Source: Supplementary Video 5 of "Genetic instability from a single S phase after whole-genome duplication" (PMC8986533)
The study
The authors make human cells tetraploid by several methods and compare them with diploid cells in the first cell cycle afterwards, looking at DNA damage, DNA replication and protein content.

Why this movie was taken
It belongs to a set of four (Videos 3-6) imaging replication in living diploid or tetraploid cells, with or without a drug given before S phase. This one is a diploid RPE-1 cell (human, hTERT-immortalised) treated with 160 nM palbociclib, a CDK4/6 inhibitor used here at low dose to lengthen G1; the paper describes washing it out before S phase. Cyan is a PCNA chromobody (TagRFP-tagged, shown in cyan) that binds endogenous PCNA; its foci mark active replication sites. Red is not a second stain: it should be the sites detected by Imaris software, as in the matching figure. Spinning-disk z-stacks (0.5 µm steps), one every 15 min; no clock is printed. Scale bar 5 µm. The small framed box at top right looks like a software overview of the imaged volume; the paper does not explain it.

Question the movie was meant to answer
How do the number, size and distribution of PCNA foci in a diploid nucleus change over time after G1 has been extended?

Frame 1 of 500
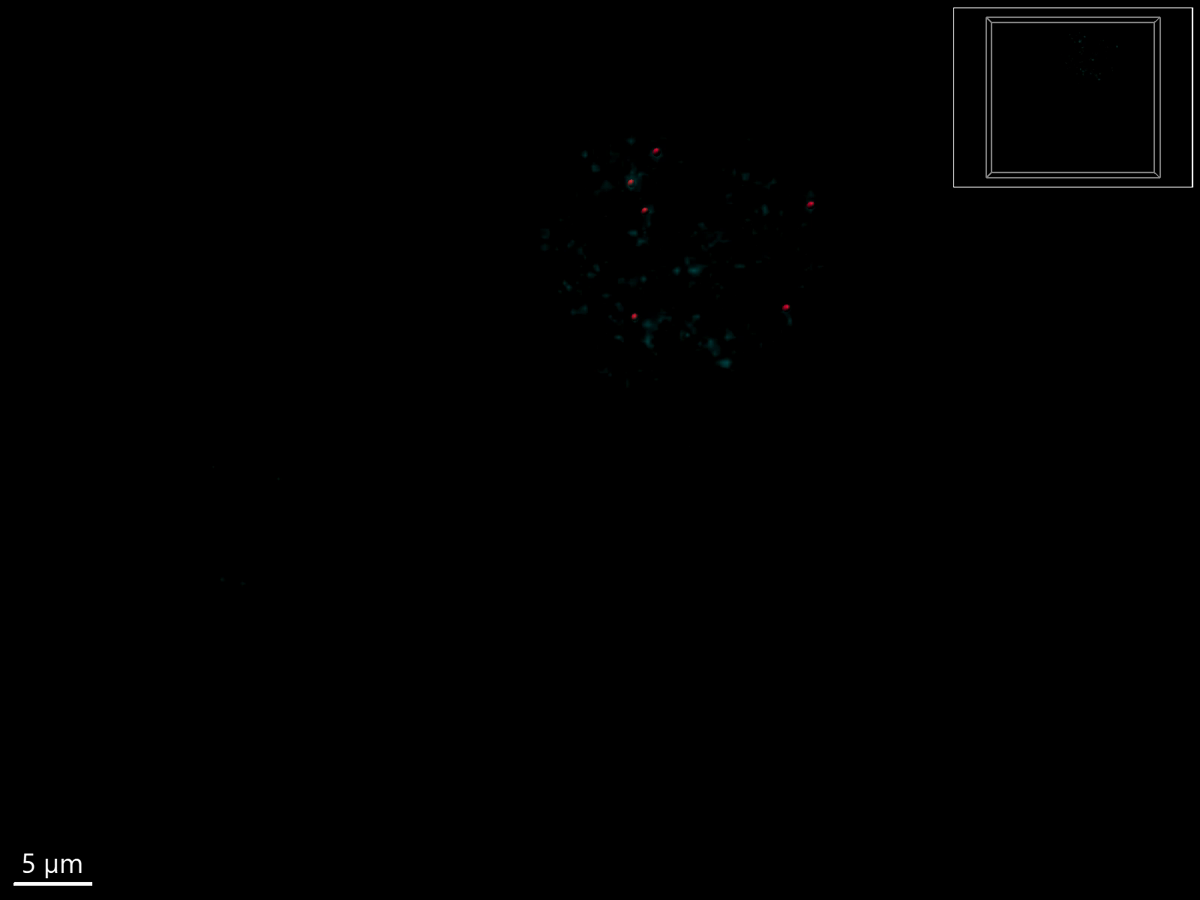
The system is the DNA replication machinery of one diploid RPE-1 nucleus. PCNA is a ring-shaped clamp that is loaded around DNA at replication forks, where it holds polymerases on the template and recruits partners such as ligase and Okazaki-fragment processing enzymes. Outside S phase, most PCNA is diffuse in the nucleoplasm. When origins fire, many clamps gather at clustered forks, and the chromobody bound to them appears as foci. In mammalian cells these typically begin as many small foci through the nuclear interior; replication then shifts to the nuclear and nucleolar edges and ends as fewer, larger foci in late-replicating heterochromatin. The foci themselves do not travel: in HeLa cells with a PCNA chromobody, old ones resolve while new ones appear elsewhere (PMC3447815). Low-dose palbociclib dampens CDK4/6, which slows Rb phosphorylation and E2F activation. The longer G1 gives the cell more time to accumulate replication factors and license origins; the movie asks how replication then unfolds in a diploid nucleus.

For now the nucleus has little organised replication. Faint PCNA patches are scattered over a region about 16–18 µm wide, and the software accepts only about six sites, spread apart. This fits late G1 or the very start of S phase, with a few fork clusters probably active. One frame cannot exclude uneven nucleoplasmic PCNA, or the sparse foci of late S; the next frames should decide.

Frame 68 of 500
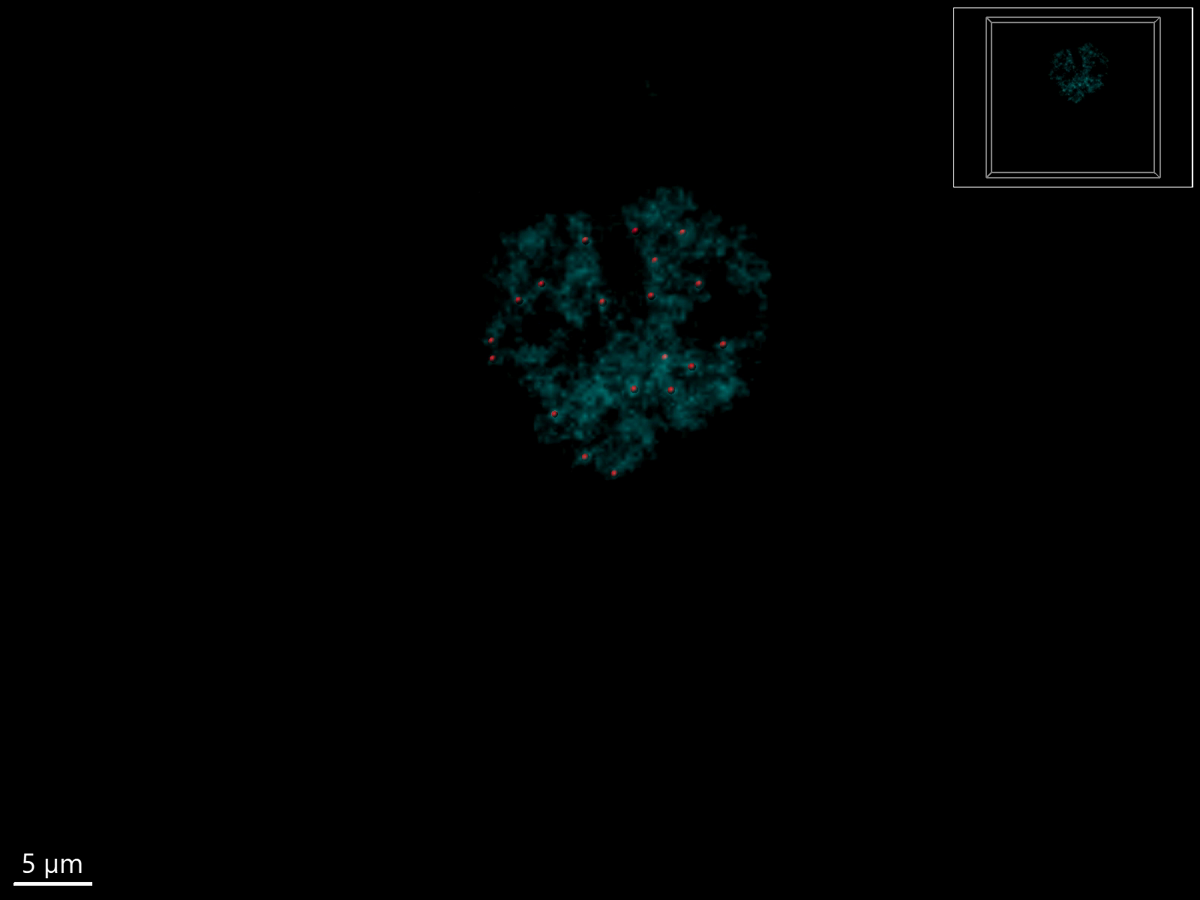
The nucleus is filling with PCNA, either because replication is starting or because unloaded clamps are accumulating before S phase. Detected sites first jump from six to about forty, spread across the whole nucleus, as a wave of early origin firing by CDK2 and DDK on licensed origins would produce. Abundant new sites argue against this being the end of S phase.

The sites then fall to roughly 15–20 while PCNA fills in as a continuous mesh: the nearly empty share of the nucleus shrinks from about two thirds to a quarter, and the mesh becomes smoother. Dense early-S foci could do this if few stand out from their neighbours, so that the software undercounts them. A diffuse pool rising above a faint background would look the same, showing first as isolated peaks that later merge. In other human cells PCNA levels climb through G1 into early S (PMC11311332), so this second reading is at least as likely, and S-phase entry is not established.

The mesh leaves several rounded gaps and a deep cleft with little PCNA. These are probably nucleoli, and perhaps a fold in the envelope, with PCNA occupying the surrounding nucleoplasm.

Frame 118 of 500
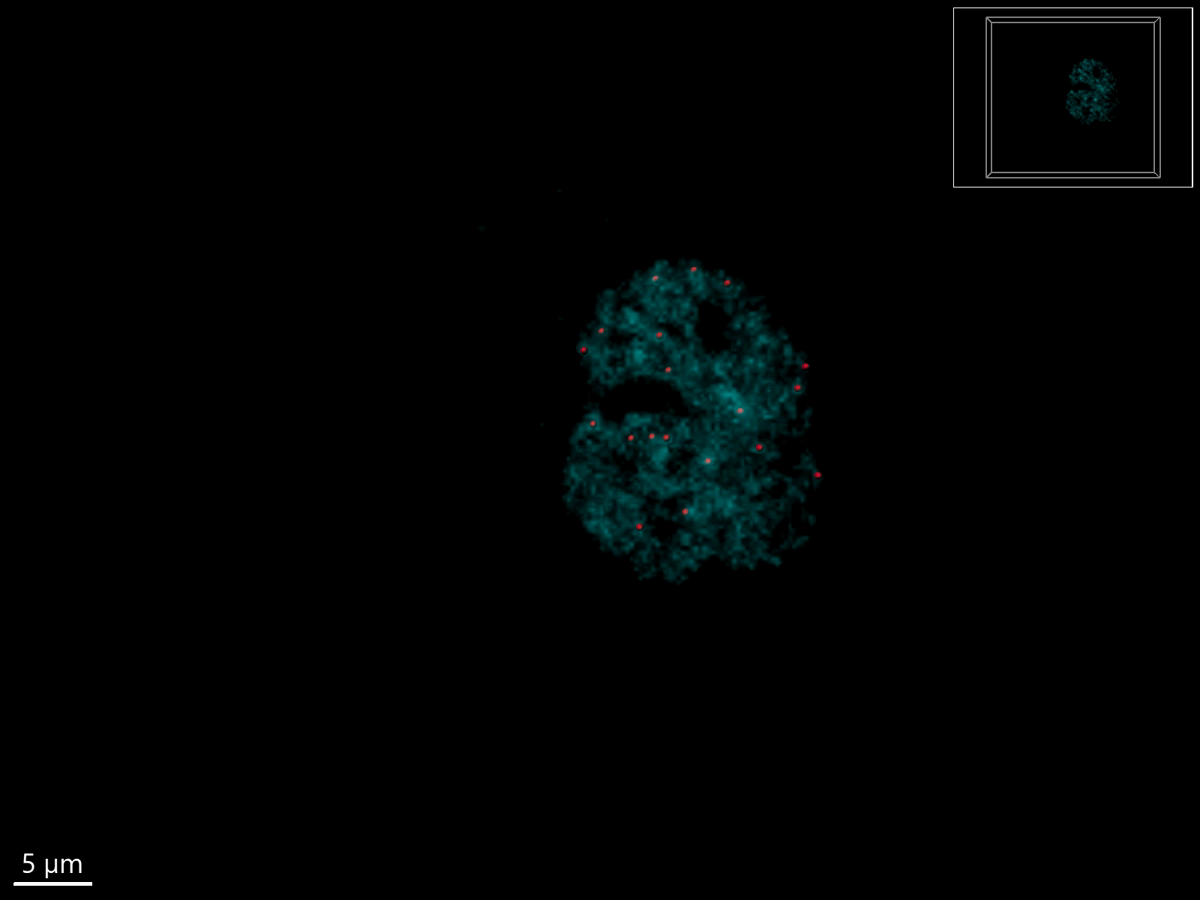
The nucleus shows no clear advance through replication in this interval. PCNA stays a fine mesh that becomes more even and fills some of the earlier gaps, while accepted sites go from about 18 to 25, down to about 8, then back to roughly 18. That swing has no trend and probably reflects weak local peaks crossing the detection threshold. No large, persistent foci form, and PCNA does not shift to the nuclear or nucleolar rims, so there is no sign of mid or late S.

The choice between the two readings stays open: this mesh could be densely packed early foci, but also mostly unloaded nucleoplasmic PCNA accumulating in an extended G1 as E2F targets are expressed. The continued smoothing leans toward the second.

The nucleus also turns by roughly a quarter and lengthens to about 21 µm. The cleft and a rounded void travel with it, as expected for lasting structures such as nucleoli or an envelope fold. The turning is probably cytoskeletal, through dynein on microtubules or actin.

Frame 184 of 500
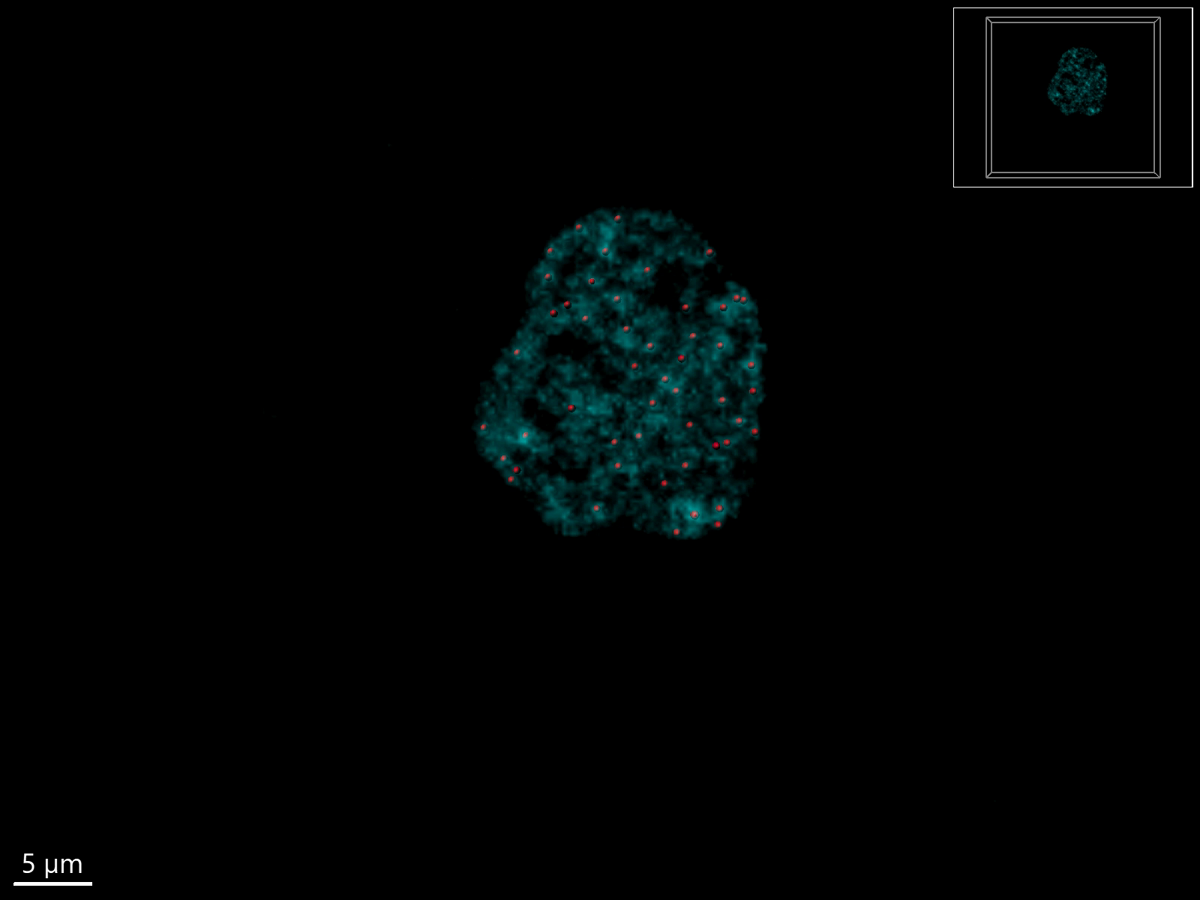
The nucleus may now be starting to gather PCNA at replication sites, but the step is not sharp. Accepted sites climb slowly from about 19 to 33, dip to about 24, then double to roughly 50 in the last 15 minutes. Clamps loaded at more clustered forks as licensed origins fire would do this, which favours early S phase over continued G1 accumulation of unloaded PCNA. The mesh itself does not become coarser, however, and the final jump comes as nuclear PCNA recovers by about a fifth from a dimmer stack while the nucleus shifts more than 3 µm. Many weak peaks could therefore have crossed the detection threshold together.

Sites lie through the interior and along the rim, the rim catches up with the interior in PCNA, and PCNA brightens in patches in two lobes at one end of the nucleus. The foci remain small, so this does not resemble late heterochromatin replication. The nuclear outline also grows by about 15%, through real growth or flattening.

The cleft has become a gap enclosed by PCNA-containing nucleoplasm, making a nucleolus near the envelope likelier than the fold I suggested.

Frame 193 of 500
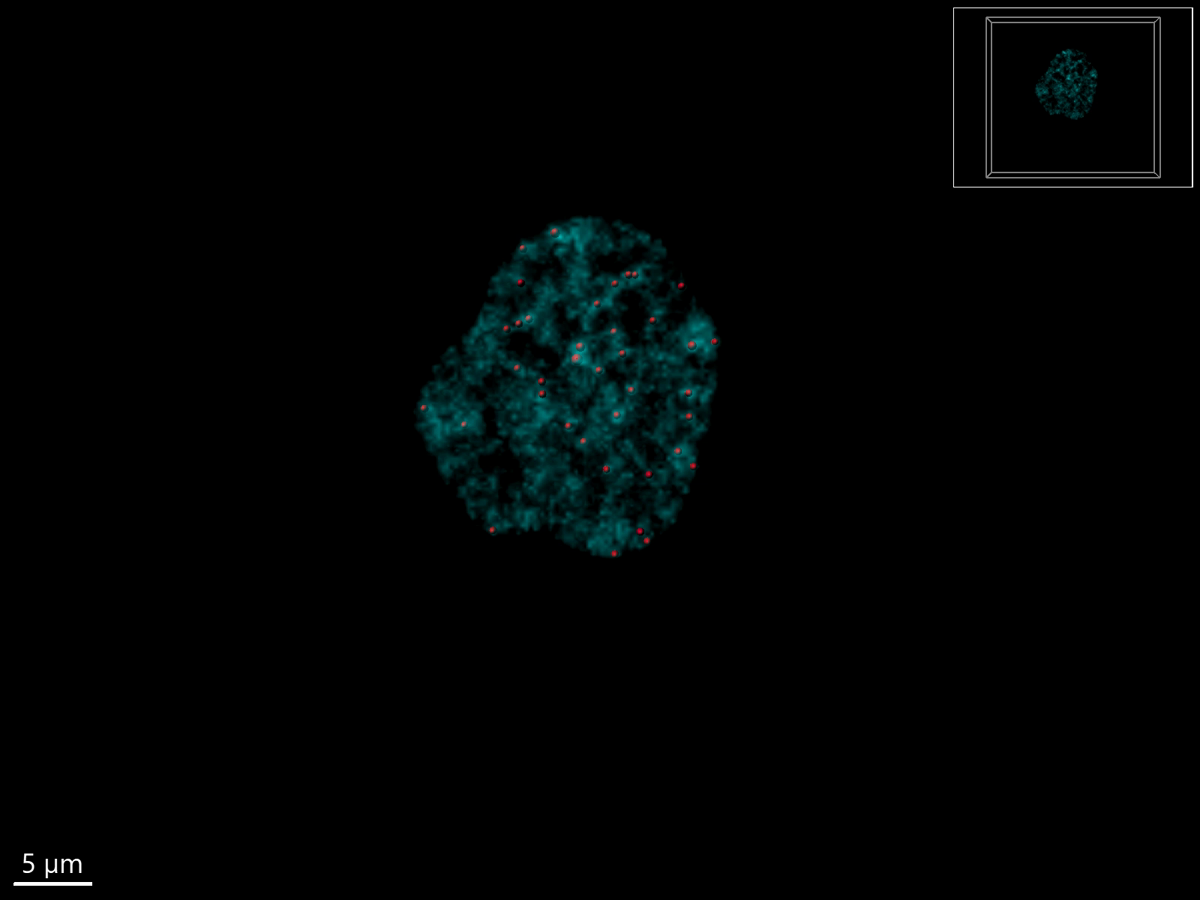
The nucleus keeps the same general PCNA pattern over these 15 minutes, with no clear step into mid or late S. Accepted sites fall from about 50 to just under 40. That drop is within the earlier swings, so it does not show origins shutting off, and it adds reason not to read the last jump in count as a burst of firing.

The broader PCNA-rich territories are steadier than the individual sites. Patches in the side lobe, the opposite shoulder and the lower lobe all remain, although the lower one loses its sharp peak. A compact bright patch near the centre now carries two neighbouring sites. This would fit chromatin domains that stay PCNA-rich while fork clusters within them assemble and finish, though threshold flicker could also explain the turnover. The foci are still small and spread from interior to rim, so probably early S.

The nucleus also shifts about 3 µm and its basal notch becomes shallower, probably through cytoskeletal forces; the PCNA-poor voids persist, as expected for nucleoli.

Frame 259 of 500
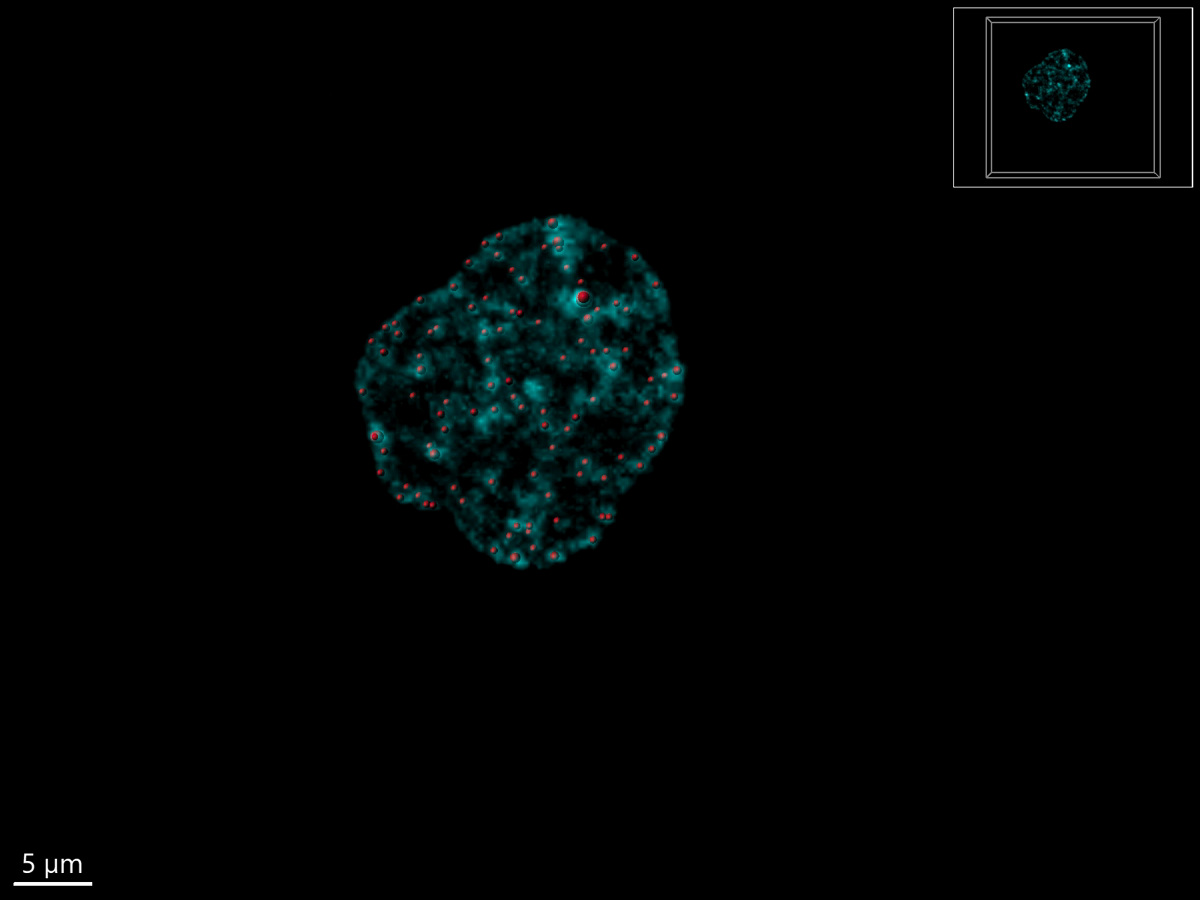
The nucleus is now probably moving from early toward mid S phase, with replication concentrating into more distinct fork clusters, many at its edge. Accepted sites rise unevenly from just under 40 to roughly 90, with a dip on the way, and exceed all earlier counts. PCNA also sharpens from a mesh into clumps separated by darker nucleoplasm, as expected if clamps are being loaded onto DNA from a diffuse pool, though higher contrast could contribute.

Sites now line much of the nuclear rim, where lamina-associated chromatin usually replicates later, while many interior sites remain, so early and mid patterns probably overlap. A few larger sites appear, including one beside a PCNA-poor void and others at the rim. They come and go between recurrently PCNA-rich territories, so they are not yet the stable large foci of late heterochromatin replication.

The nucleus broadens from about 19 to 21 µm and becomes more lobed, through growth, flattening or cytoskeletal forces.

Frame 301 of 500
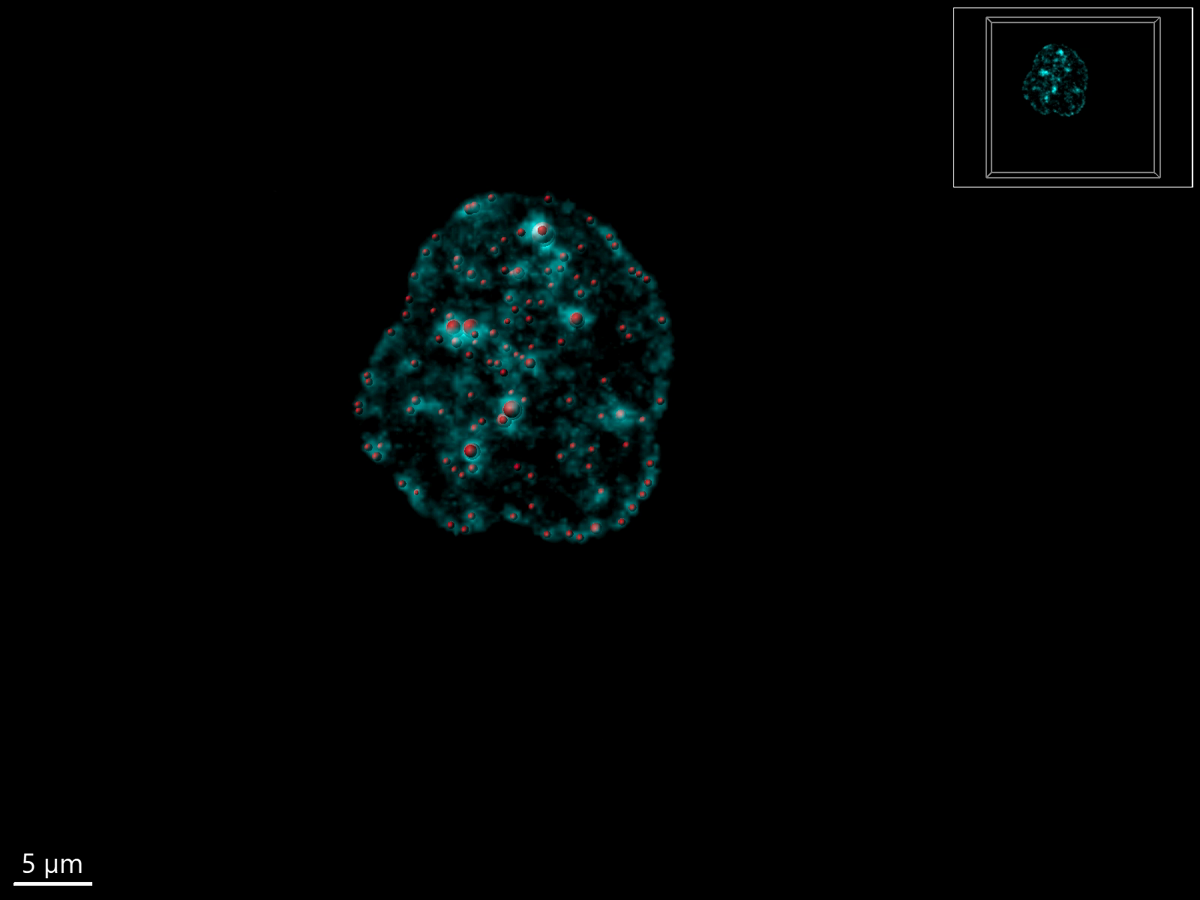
The nucleus now looks to be in mid S phase, with replication at the rim and in a few large interior sites that last. Small foci line nearly the whole envelope, as expected when lamina-associated chromatin replicates, and accepted sites rise modestly to a little over 100. Near the centre, a PCNA-rich patch develops into a pair of large sites that stays through most of the interval. A second territory in the side lobe intensifies later and stays bright, and another bright focus appears near one end only at the close. My earlier description of large sites as transient therefore no longer holds for these.

Each large site probably contains many forks working through compact chromatin, perhaps perinucleolar or pericentromeric; PCNA gathered at DNA repair sites is less likely but not excluded. Nucleoplasm between the sites darkens in places, consistent with clamps redistributing as earlier domains finish. Many small interior foci persist, so this is not yet a pure late-S pattern.

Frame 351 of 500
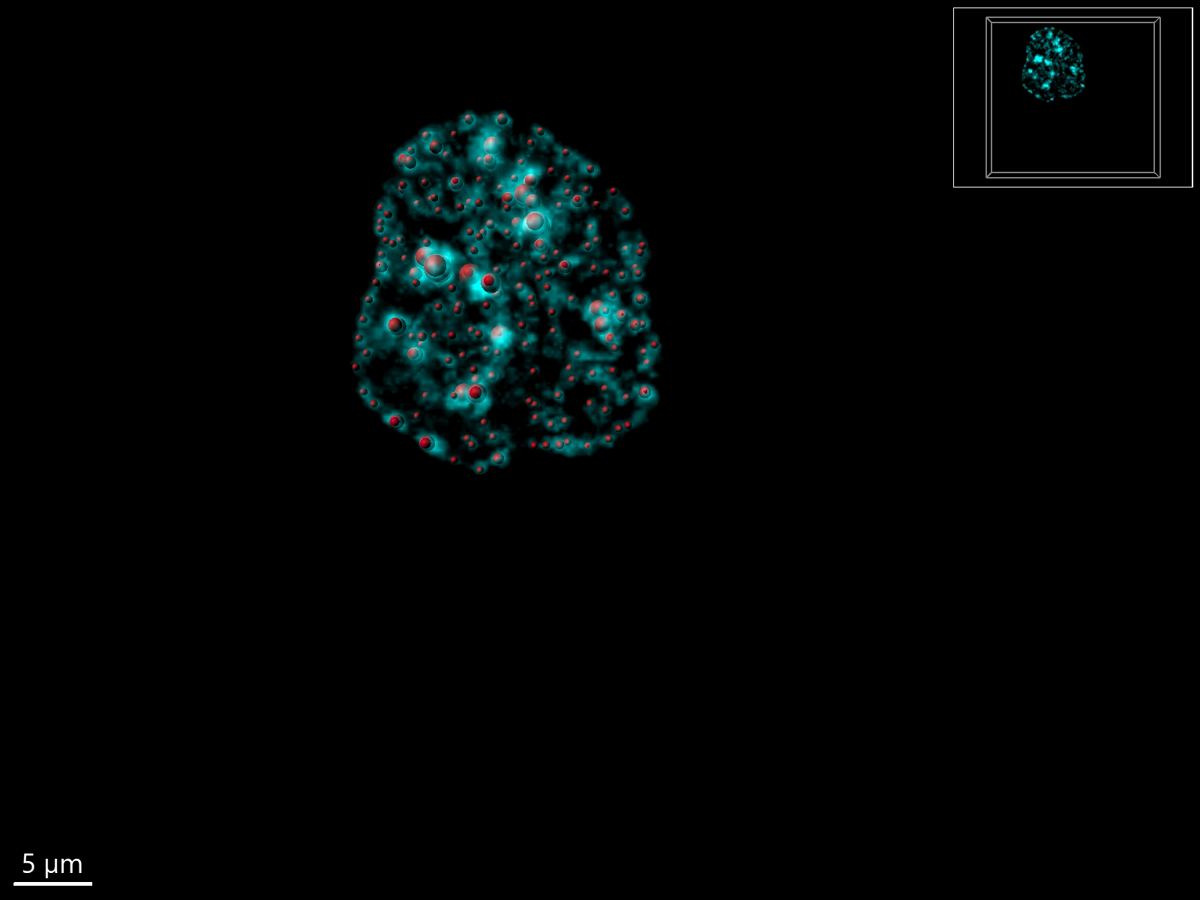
The nucleus goes deeper into mid S phase, with replication concentrating in compact chromatin while forks elsewhere stay active. Accepted sites rise from about 110 to roughly 165, and the larger foci become brighter and more numerous, so this is not yet the falling count expected in late S.

The large domains follow different schedules. The focus near one end intensifies early, stays prominent, then fades into a weaker patch, as expected if its cluster of forks finishes copying that domain. The central pair is reduced to one modest site with a bright patch, whereas the side-lobe territory persists and ends as several neighbouring large sites reaching toward the centre. A cluster in the opposite lobe strengthens later. This staggering favours domain-by-domain replication over a uniform contrast change, although movement in depth could alter individual foci.

PCNA at the rim breaks from a nearly even band into separate beads, including two larger foci near the base, probably lamina-associated domains. The PCNA-poor areas sharpen too, probably nucleoli together with chromatin that is already copied or still waiting.

The nucleus shifts nearly 5 µm, mostly at the end, and loses its side bulge, probably through cytoskeletal forces.

